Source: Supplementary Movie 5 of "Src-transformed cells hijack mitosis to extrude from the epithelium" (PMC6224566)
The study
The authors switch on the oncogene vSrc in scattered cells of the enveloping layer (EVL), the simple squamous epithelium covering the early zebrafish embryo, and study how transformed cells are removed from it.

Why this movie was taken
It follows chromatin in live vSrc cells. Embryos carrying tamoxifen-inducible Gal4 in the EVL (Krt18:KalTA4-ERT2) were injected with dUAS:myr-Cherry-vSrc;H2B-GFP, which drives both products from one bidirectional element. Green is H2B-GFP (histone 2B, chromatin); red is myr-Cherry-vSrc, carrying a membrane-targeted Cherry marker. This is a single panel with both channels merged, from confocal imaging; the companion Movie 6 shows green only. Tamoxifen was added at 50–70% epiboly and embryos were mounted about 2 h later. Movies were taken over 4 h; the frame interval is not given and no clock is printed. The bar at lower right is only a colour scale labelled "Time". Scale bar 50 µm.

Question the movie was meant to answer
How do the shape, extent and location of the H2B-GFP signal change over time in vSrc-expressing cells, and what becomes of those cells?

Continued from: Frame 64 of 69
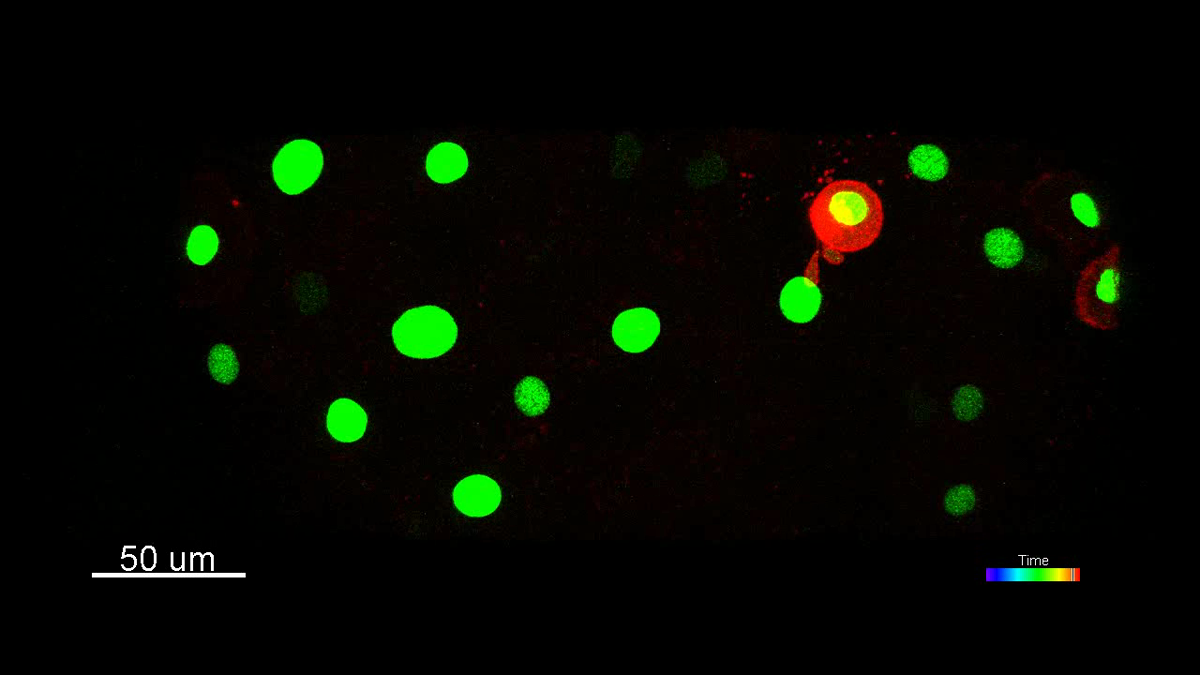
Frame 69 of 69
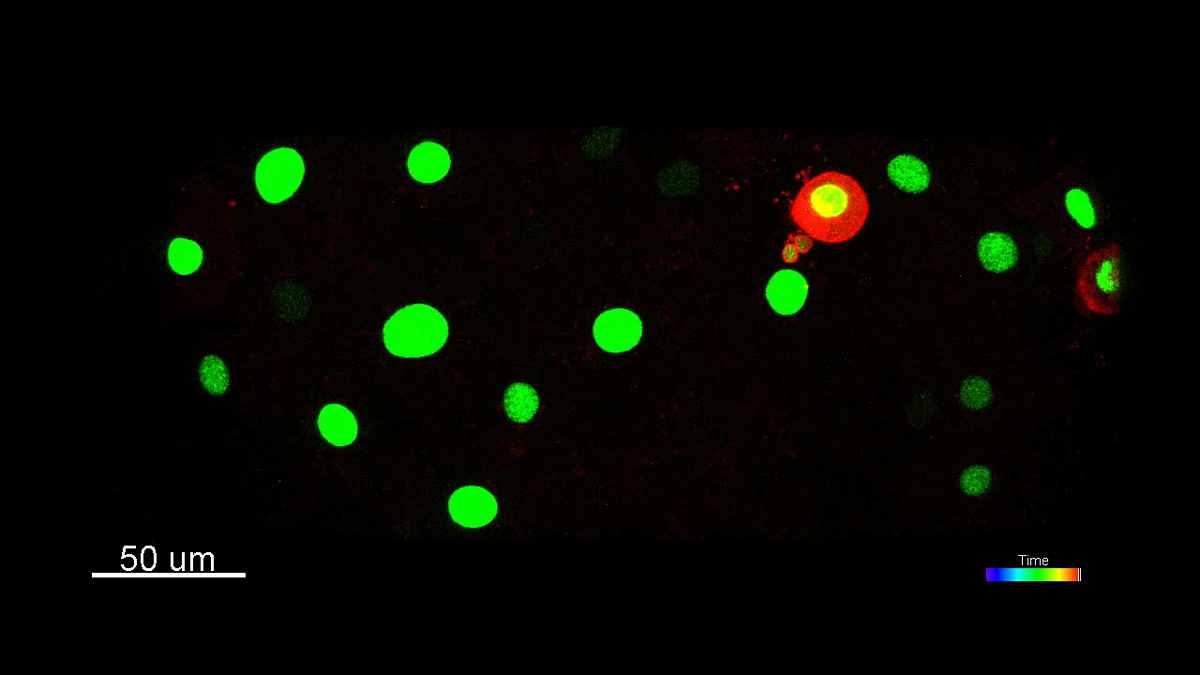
The rounded vSrc cell ends the movie still attached or close by, probably unfinished in extrusion, with H2B-GFP increasingly outside its nucleus. It stays about 24 µm wide, drifts about 6 µm with the sheet and comes no closer to its lower neighbour. The cone withdraws from that neighbour within one frame, and the membrane-bound lobes keep rearranging, ending as two touching bodies about 5 µm across, consistent with blebbing or partial shedding.

Inside a myr-Cherry-vSrc rim, these bodies now hold compact H2B-GFP that at its brightest is several times brighter than the cell's cytoplasm. Small chromatin fragments, or histone concentrated there, would explain this better than an even share of cytoplasm. The cytoplasm itself also keeps brightening at nearly constant area, which fits leakage from the nucleus, with continued synthesis not excluded. The main chromatin remains one saturated mass about 12 µm across, slightly smaller than at rounding. It shows no wholesale apoptotic breakup, but early death is possible; mottling over it comes from overlying Cherry.

The second vSrc cell, at the incoming edge, falls from about 28 to 23 µm in visible height, with an uneven membrane and less regular nucleus. Two nuclei below shift 5–8 µm toward it, against the drift, favouring contraction, though tilt persists. Most other vSrc cells keep whole interphase nuclei, so the response is asynchronous.

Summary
The EVL is a tight squamous sheet in which scattered cells co-express vSrc and H2B-GFP. Dose and timing vary, so the cells respond asynchronously. Assuming 69 frames span 4 h (about 3.5 min each), most labelled nuclei stay whole and in interphase while the embryo rolls under the objective.

At about 70 min (frame 20) one cell's nuclear envelope gives way in mitosis: its chromosomes condense and free H2B-GFP floods the cytoplasm. It divides in the sheet plane by frame 24. By frame 28 both daughters have smooth nuclei, and they stay spread until they roll from view.

Near the edge where cells roll into view, another cell steadily accumulates myr-Cherry-vSrc while holding its shape. It narrows from about 175 min (frames 50–51), collapses within one frame between 52 and 53, then rounds to about 24 µm. This is probably actomyosin tension with weakened junctions. The rounded cell extends and retracts membrane lobes until about 240 min, with its main chromatin still one mass. A second cell at that edge probably begins contracting from about frame 61.

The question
The movie answers partly. Three chromatin behaviours appear. Most nuclei stay compact. One cell shows reversible histone release and chromosome segregation, leaving two daughters in the sheet (frames 20–28). In the contracting cell, chromatin goes from a 12 by 15 µm oval to a rounder saturated mass of about 12 µm, without wholesale fragmentation. Its cytoplasmic H2B-GFP doubles in brightness at the collapse but not in total, as expected if the cell thickens; that total is about a tenth of the mitotic release, so the envelope has not opened as in prometaphase. From about frame 61 H2B-GFP outside the nucleus does rise, and from weak beginnings at frames 57–58 the lobes end as two bodies with compact H2B-GFP several times brighter than the cytoplasm. Leakage, small chromatin fragments or continued synthesis could contribute.

That cell probably is extruding, but height, direction and detachment are not visible. In the authors' cross-section movie of another vSrc cell (Movie 2), a smaller piece splits off below the sheet while the main body stays above; whether the lobes here correspond is a guess. Saturation hides chromatin texture, so earlier mitotic entry or early death is not excluded. One condensing nucleus (frames 29–35) probably divides, but its fate is hidden.

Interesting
1. H2B-GFP brightness does not predict contraction: several nuclei saturate without visible Cherry around them and show no sign of contraction, although their cell outlines cannot be seen. Both contracting cells are strongly Cherry-positive and brightening. The cell outlined at the start loses its Cherry steadily, nearly to background by frame 51, and keeps a whole nucleus. Membrane vSrc level may set a threshold, with stable histone recording past expression; bleaching may contribute to the fading. Moderately sure, from few cells. Test by tracking Cherry and cell area together, with kinase-dead vSrc as control.

2. The contracting cell holds its area through rising vSrc, narrows over two or three frames, then loses about half its remaining area in one. A second trigger, such as junction failure or cell-cycle entry, may be needed. The collapse is clear; the trigger is a guess. Test with myosin, cadherin and cell-cycle reporters, and Cdk1 or myosin inhibition.

3. The largest nucleus widens from about 15 µm (frame 1) to about 21 µm by frame 32, then holds without dividing. Other saturating nuclei widen by about 2–4 µm, while two that stay dim change by about 1 µm or less. This could mean nuclear growth, flattening or extra DNA replication, but saturation and viewing angle inflate apparent size, so confidence is low. Test with unsaturated z-stacks, DNA quantification and H2B-GFP-only embryos.

